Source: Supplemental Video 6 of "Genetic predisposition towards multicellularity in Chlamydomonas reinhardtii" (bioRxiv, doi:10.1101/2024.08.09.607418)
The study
The authors mixed ten C. reinhardtii founder strains in equal proportions and passaged replicate populations weekly for 40 transfers (about 600 generations), either with the predatory protist Paramecium tetraurelia or with settling selection by slow centrifugation. They then compared isolates with their ancestors.

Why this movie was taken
It is one of a set of time-lapses of ancestral and evolved strains. This one shows an isolate from the predation-selected lines; which isolate is not stated (PS02-40-C if the videos follow the order of the paper's Figure 2, but this is unsure). Vortexed, diluted, growing cultures were put in TAP medium in a 96-well plate and imaged near the centre of the well bottom by transmitted light on an inverted microscope at 200x. Single grey-scale panel; no stain or fluorescent marker. Images were taken every 30 min for 72 h (the file has 142 frames). No clock or scale bar is visible in the frames supplied.

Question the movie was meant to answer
How do the cells of this isolate grow and reproduce, and how do any groups of cells come about?

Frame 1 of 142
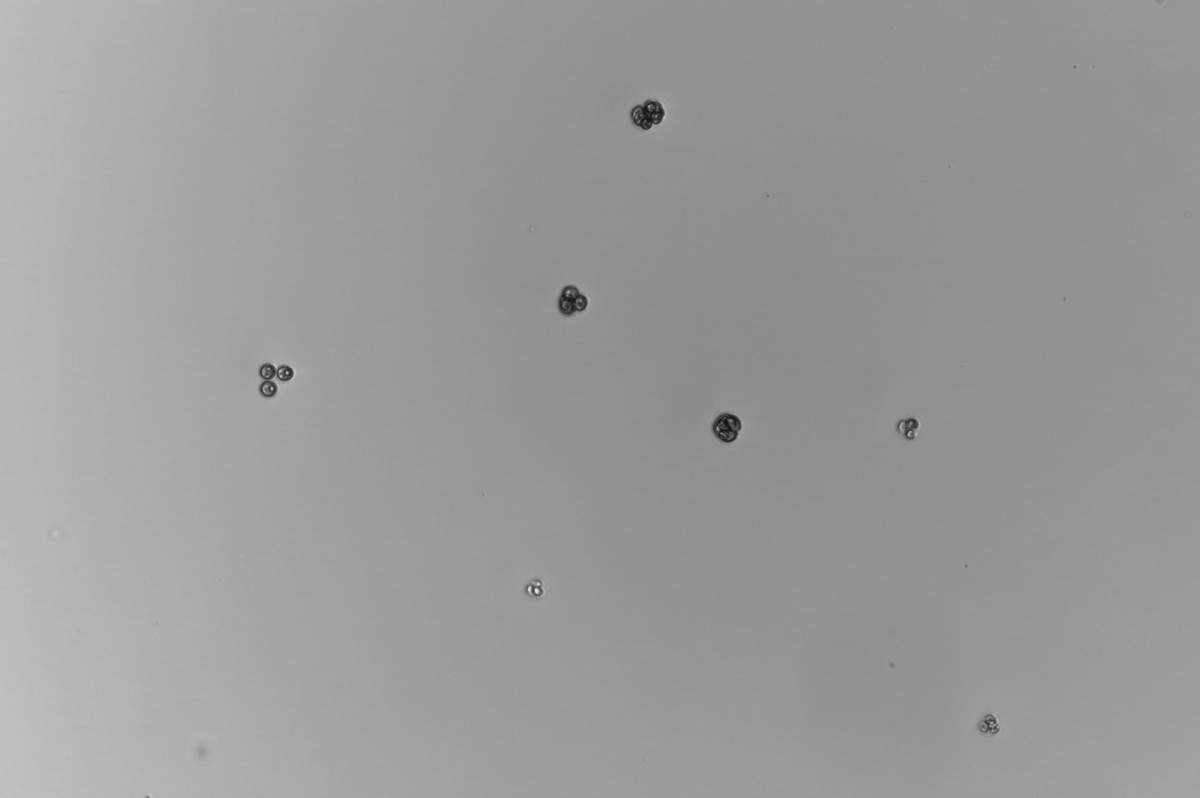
Chlamydomonas reinhardtii is normally a solitary green alga: a walled cell with one cup-shaped chloroplast and two flagella. In TAP it grows on light and acetate, enlarges several-fold, resorbs its flagella, then divides by multiple fission, usually into 2, 4, 8 or more daughters inside the mother wall. In wild-type strains the daughters secrete a hatching protease that digests this wall, and they swim away. Groups could therefore arise clonally, if daughters stay in the wall or remain stuck together after hatching, or by aggregation, if separate cells meet and adhere. Following isolated founders for 72 h can tell these apart. Larger groups may be harder for Paramecium to ingest, a plausible reason selection favoured them.

At the start, this isolate already exists as about seven well-separated clusters, each with roughly three to eight visible cells, and no clear lone cell is in focus. Because the culture was vortexed, the cells are probably held by wall or matrix rather than loose contact. One compact group has a smooth, round outline, consistent with daughters inside a mother wall; another is a looser trio of rounded cells. Cell size differs between clusters, suggesting unsynchronised cycles. One frame cannot show how these groups formed, or whether any cell is motile.

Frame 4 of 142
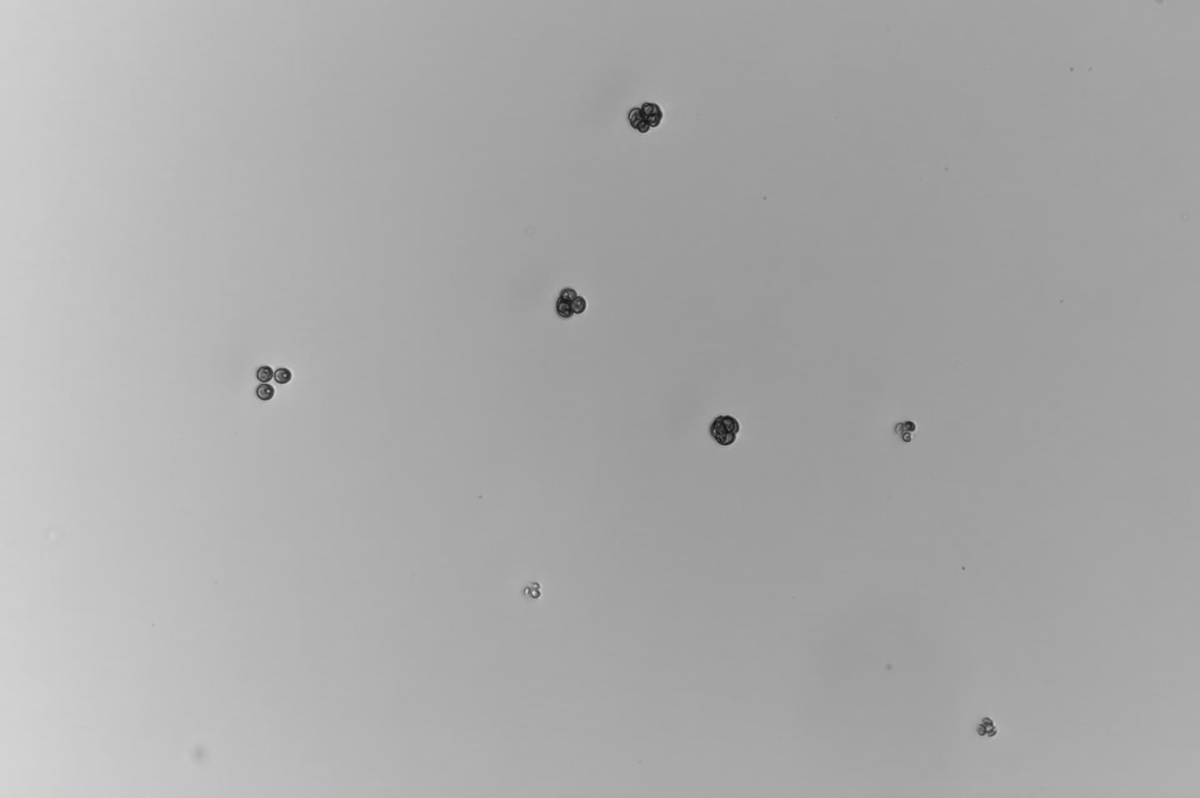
Over these 1.5 h the cells stay in their groups, with no clear division, release or merging. All seven clusters keep their cell arrangement and orientation, and they shift together by the same small amount, which is stage drift rather than swimming. Beating flagella would probably turn or carry such small groups between frames, so these cells are probably non-motile, either without working flagella or stuck to the well bottom. Without movement, these groups have little chance to meet and aggregate.

The cells are probably in the growth part of their cycle. If volume doubles in about 8 h, 1.5 h would add only around 5% to a cell's diameter, too little to measure here. The compact group's outline looks slightly more lobed, perhaps because its cells are swelling against a shared mother wall, though a small focus change could look the same. The loose trio stays together although its cells barely touch, so an unseen wall remnant or matrix may hold them, or they may simply be resting side by side.

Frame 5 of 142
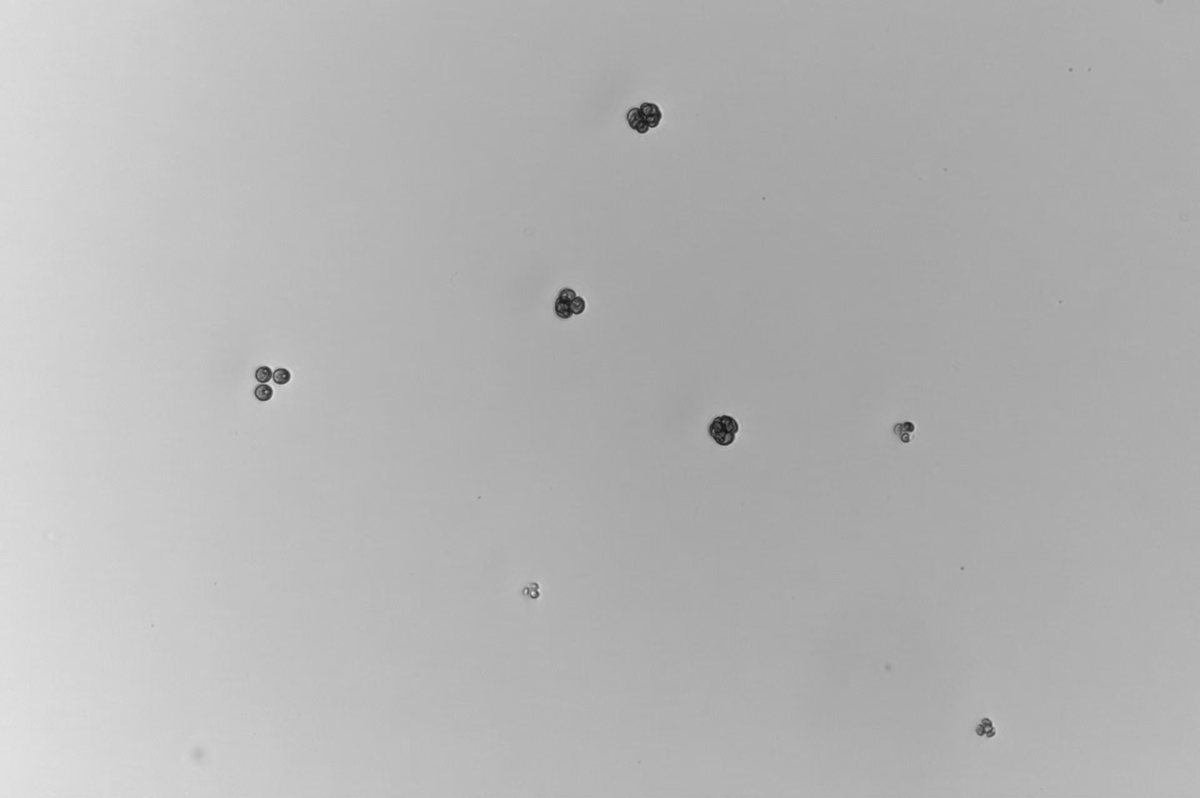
The cells remain in interphase, or at least show no division, over this half hour: all seven groups keep the same visible cells in the same arrangement, and only the shared stage drift continues. In other C. reinhardtii cultures, one round of multiple fission takes roughly 30 to 40 min, so a cell dividing now could already show a cleavage furrow. None is visible, though cleavage in the tightly overlapping groups could be missed.

In the loose trio, each cell stays round and undivided, and the bright spots inside the cells hold nearly the same positions. The spots could be the pyrenoid, a starch-sheathed body in the chloroplast, or simply light focused by the round cell. If they are real structures, the cells are not turning individually, which adds modest support for non-motility. It does not show whether wall, matrix or simple resting contact keeps them together.

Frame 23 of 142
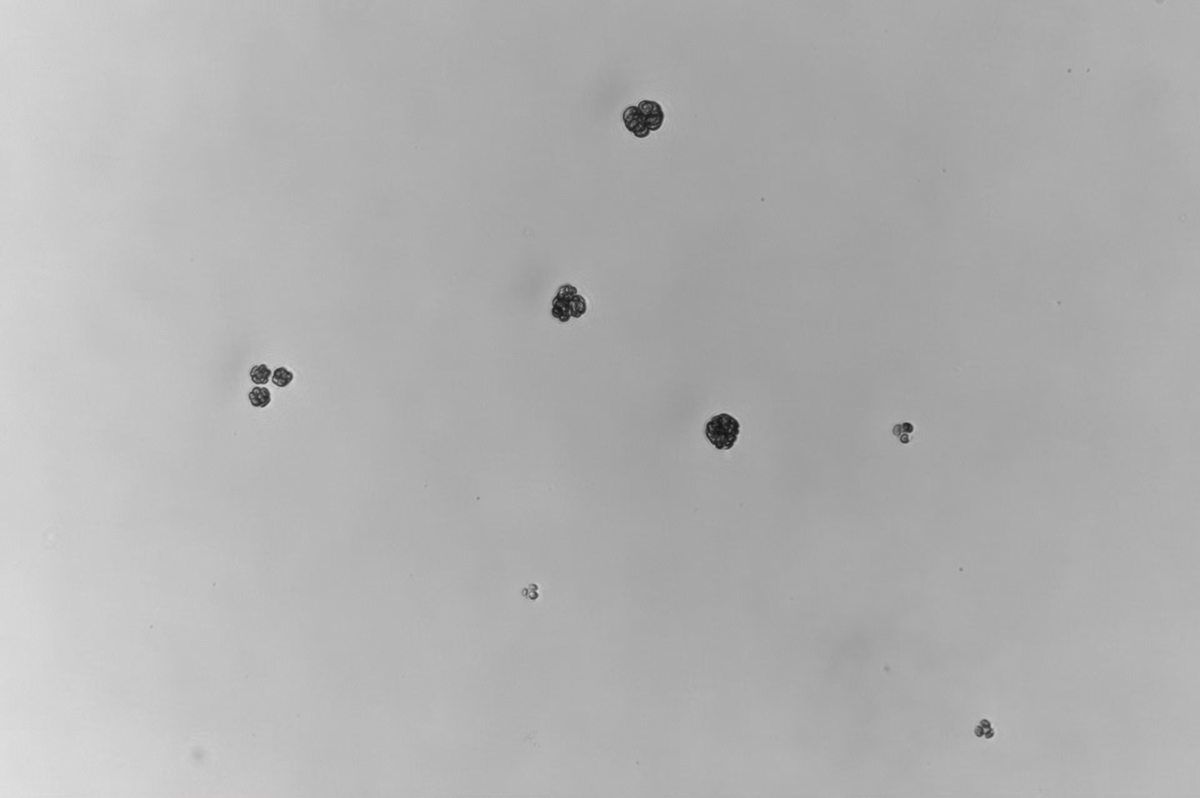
The larger cells have now passed from growth into multiple fission, making new cells inside existing groups. The loose trio shows this best: its cells stay round and widen by about 10% by 7 h, roughly a third more volume. By about 8 h into the movie the lower one looks notched, and 1.5 h later all three are cleaved. By 10 h the lower knot shows about eight small daughters, and by 11 h the other two are divided almost as finely. This fits rapid successive cleavages with little growth between them (about 30 min each in other cultures; PMC9448001). Their near-synchrony suggests that the three are sisters of similar size, though it does not prove it.

The group between the trio and the uppermost one divides in the same hours: two of its lobes are finely cleaved by 8 h, and its last large cell furrows then and becomes a packet by 11 h. The compact group also becomes finely subdivided between 8 and 10 h. The uppermost group only grows, widening by about a fifth with its large cells undivided, so groups differ in phase. No group merges or visibly sheds cells, so this increase is clonal. Wild-type daughters also stay briefly within the mother wall, so failed hatching is not yet shown.

The three smallest groups barely change; their cells may be slow-growing, quiescent or dead.

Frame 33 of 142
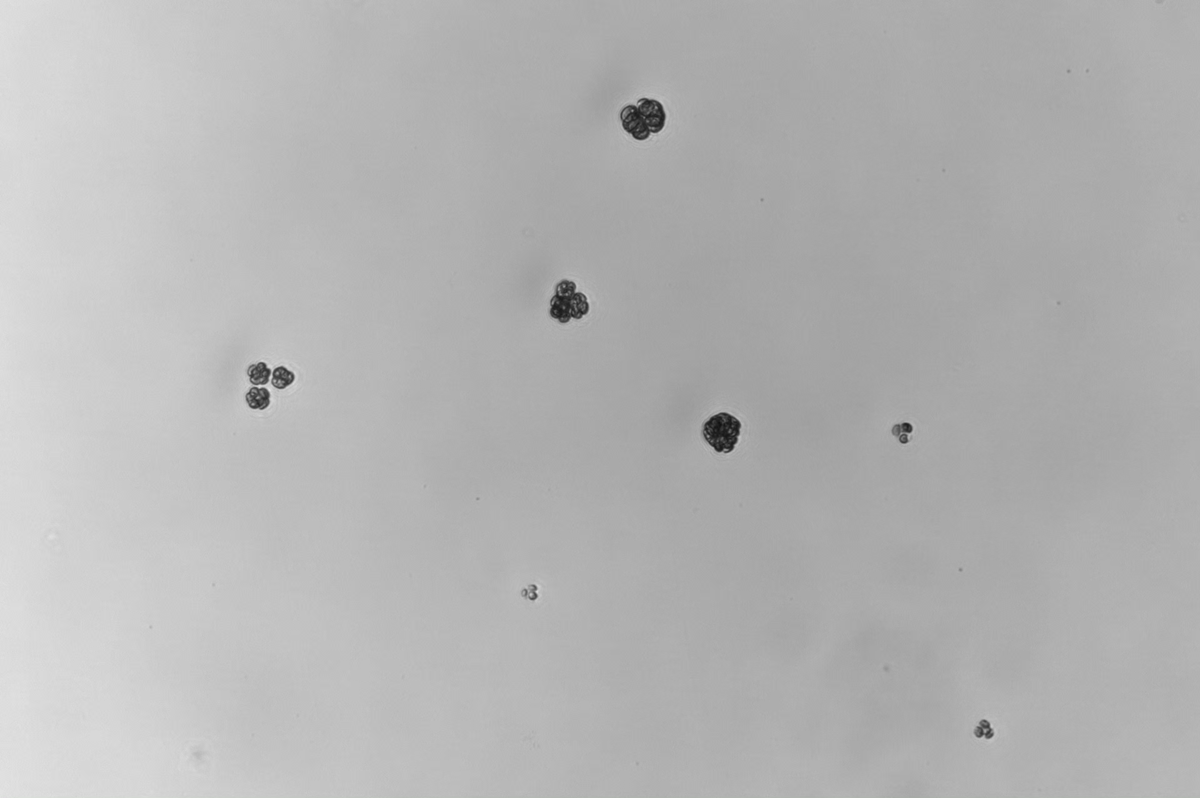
The new daughters have stayed together and started growing, so division has enlarged the groups rather than released single cells. In the trio, each knot still holds its daughters at 16 h, about 6.5 h after all three mothers were visibly cleaved. In wild-type C. reinhardtii, hatching usually follows within a few hours, so this delay favours failed or slow separation. The daughters may be held by an undigested mother wall or by shared matrix.

The knots and the three larger groups widen gradually, by roughly 10%. The daughters' outlines become rounder and more distinct, as expected if they are refilling after division, though slight focus change may contribute. The uppermost group, which had not visibly divided, may now be entering fission: from about 15 h the contents of its upper cell change pattern, and at 16 h they draw away from the edge, leaving a thin pale crescent under a curved outline that is probably the mother wall. No clear furrow is visible yet. No group swims, merges or visibly sheds cells.

The three smallest groups still show no clear growth, making quiescence or death more likely than merely a late cycle.

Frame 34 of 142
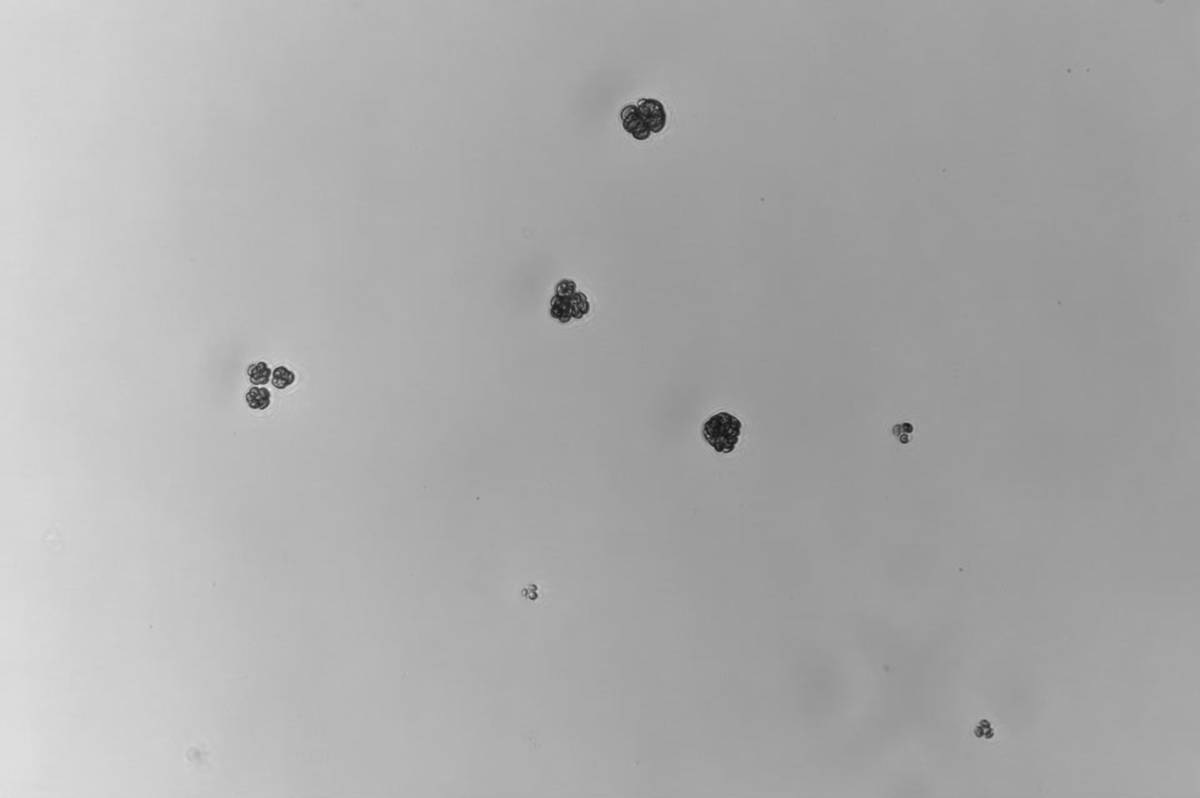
The uppermost group's upper lobe is probably starting multiple fission, while the other groups remain in growth. At 16.5 h the contents of that lobe have lost the large, single-cell pattern seen at 15 h and look broken into several smaller areas, and the pale crescent under the outline persists. The large cells of its other lobe keep their pattern, so a change of focus alone is an unlikely explanation. No complete furrow can be resolved yet.

Each knot of the trio keeps its daughters in the same arrangement, now about 7 h after all three mothers were visibly cleaved. That slightly strengthens the case for failed or slow separation, but does not tell retained mother wall from shared matrix. No group hatches or merges.

The small three-celled group beside the compact one also keeps its size and arrangement. Its cells still differ in darkness, perhaps through differing pigment or physiological state, though differing focal height could do the same. This short interval cannot separate quiescence from death.

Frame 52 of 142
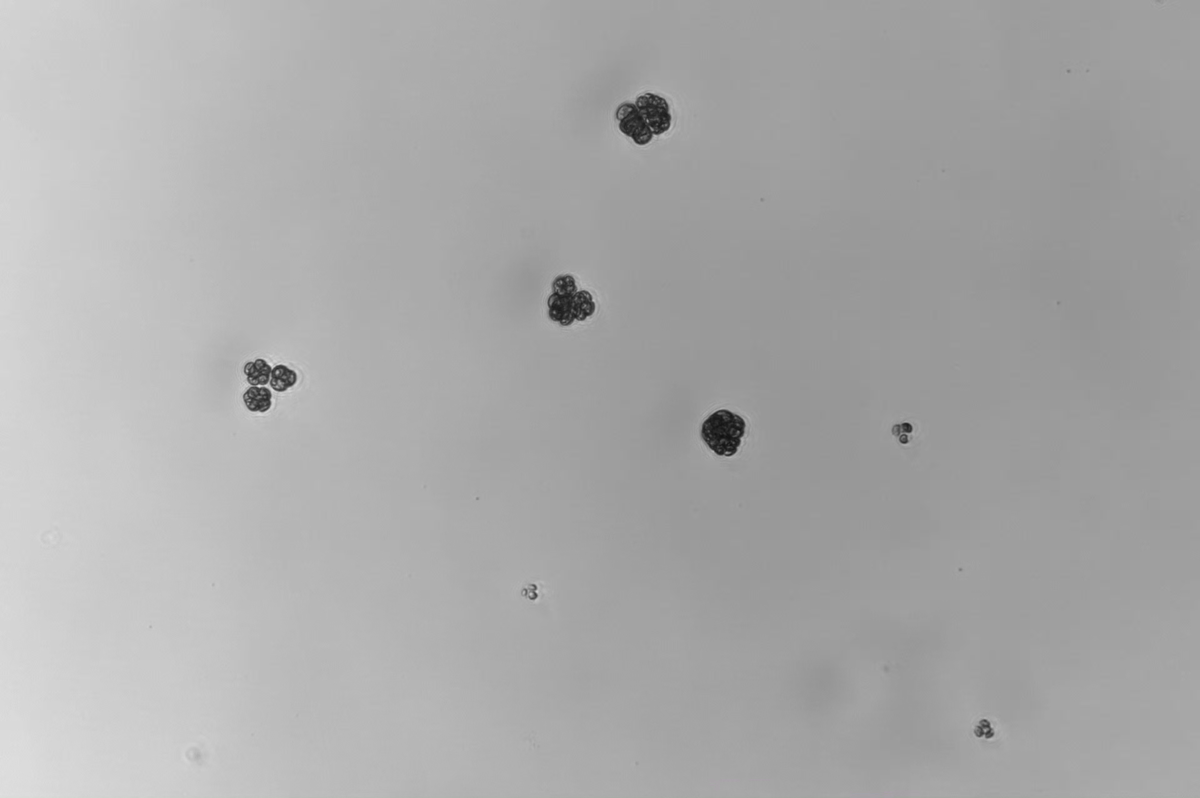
The larger groups keep growing as coherent clonal units, and the uppermost group now makes its first visible division here. Its upper lobe is furrowed by about 17.5 h and finely partitioned by 19 h, roughly 9 h after the other growing groups divided. The large cells of its other lobe stay undivided and swell, so cells of one group are out of phase. Overlap prevents a reliable count.

Between 16.5 and 25.5 h the uppermost group widens by about a fifth, the group between it and the trio by nearly as much, and the compact group by roughly 15%. Cleavage alone adds little volume, so this expansion mainly reflects growth.

In the trio, each knot swells by about 15% yet keeps its daughters some 16 h after cleavage was visible in all three. This is now strong evidence for failed separation rather than a short hatching delay. A stretching mother wall or adhesive matrix could hold them.

A clearer groove separates two lobes of the uppermost group, perhaps because the growing lobes push apart, but no fragment breaks off. The three smallest groups remain unchanged, making ordinary slow growth less likely than arrest or death.

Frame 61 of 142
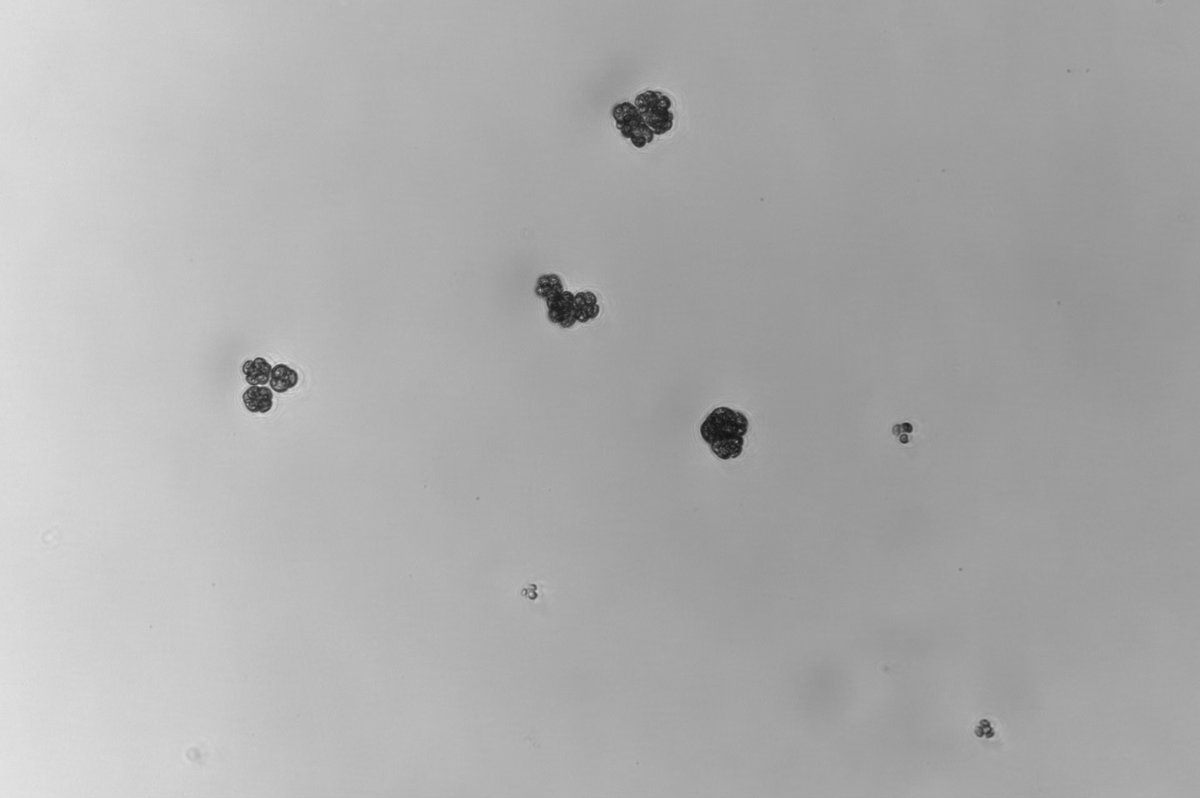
Growth is now rearranging the groups, as daughter clusters shift apart without detaching. In the group between the uppermost one and the trio, a multicellular lobe swings outward, mostly between 26 and 28 h, then moves little. It still touches the rest at a narrow junction at 30 h. The other cells stay in place, so neither drift nor swimming explains this. Probably expanding cells pushed it until a retaining wall or some adhesive contacts gave way, leaving a local tether. This could precede fragmentation, but no propagule has been released.

The compact group changes faster: between 29 and 30 h a cleft sets off a lower lobe from its rounded mass, perhaps through rupture of a confining wall or a slight roll of the group. Over the same hour, large cells in the lower lobe of the uppermost group become finely subdivided, consistent with another round of multiple fission, with daughters retained.

The trio's knots remain intact, and the three smallest groups remain arrested or dead.

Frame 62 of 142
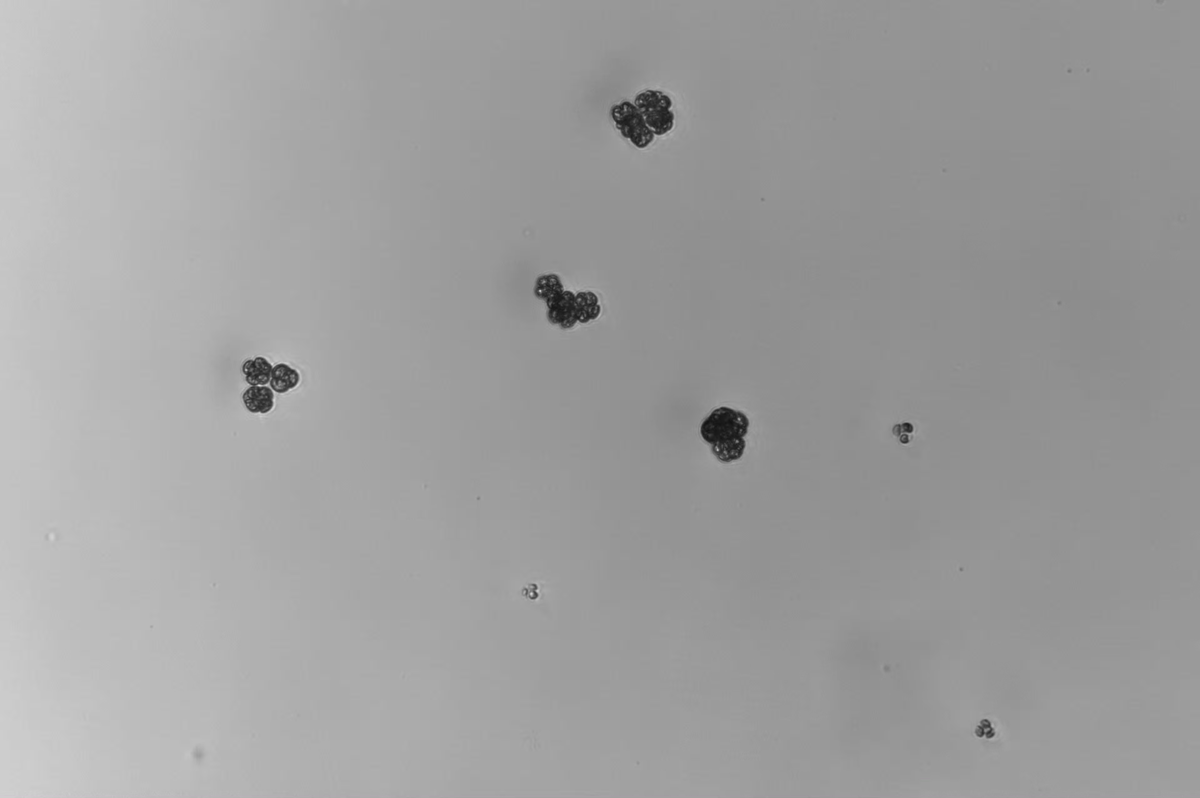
The compact group's new lobe is still working its way outward at 30.5 h, so the rearrangement of the previous hour was lasting and has not stopped. The group's longest span grows by about 5% in this half hour, as much as in the whole hour before, while the other groups lengthen by 2% or less. The lobe's cells look more distinct and the cleft beside it is deeper, while the larger mass keeps nearly the same outline. That mildly favours local yielding of a wall or adhesive contacts over a roll of the whole group, though a small tilt of the lobe remains possible and the focus shifts slightly here.

In the uppermost group, fission is spreading through the lower lobe. Its cells stay finely divided, and the large pale cell at its outer end now shows several internal partitions, with the daughters retained. The neighbouring group's swung-out lobe is still tethered, and the trio's knots are intact. No cell or fragment leaves, and the three smallest groups still do not grow.

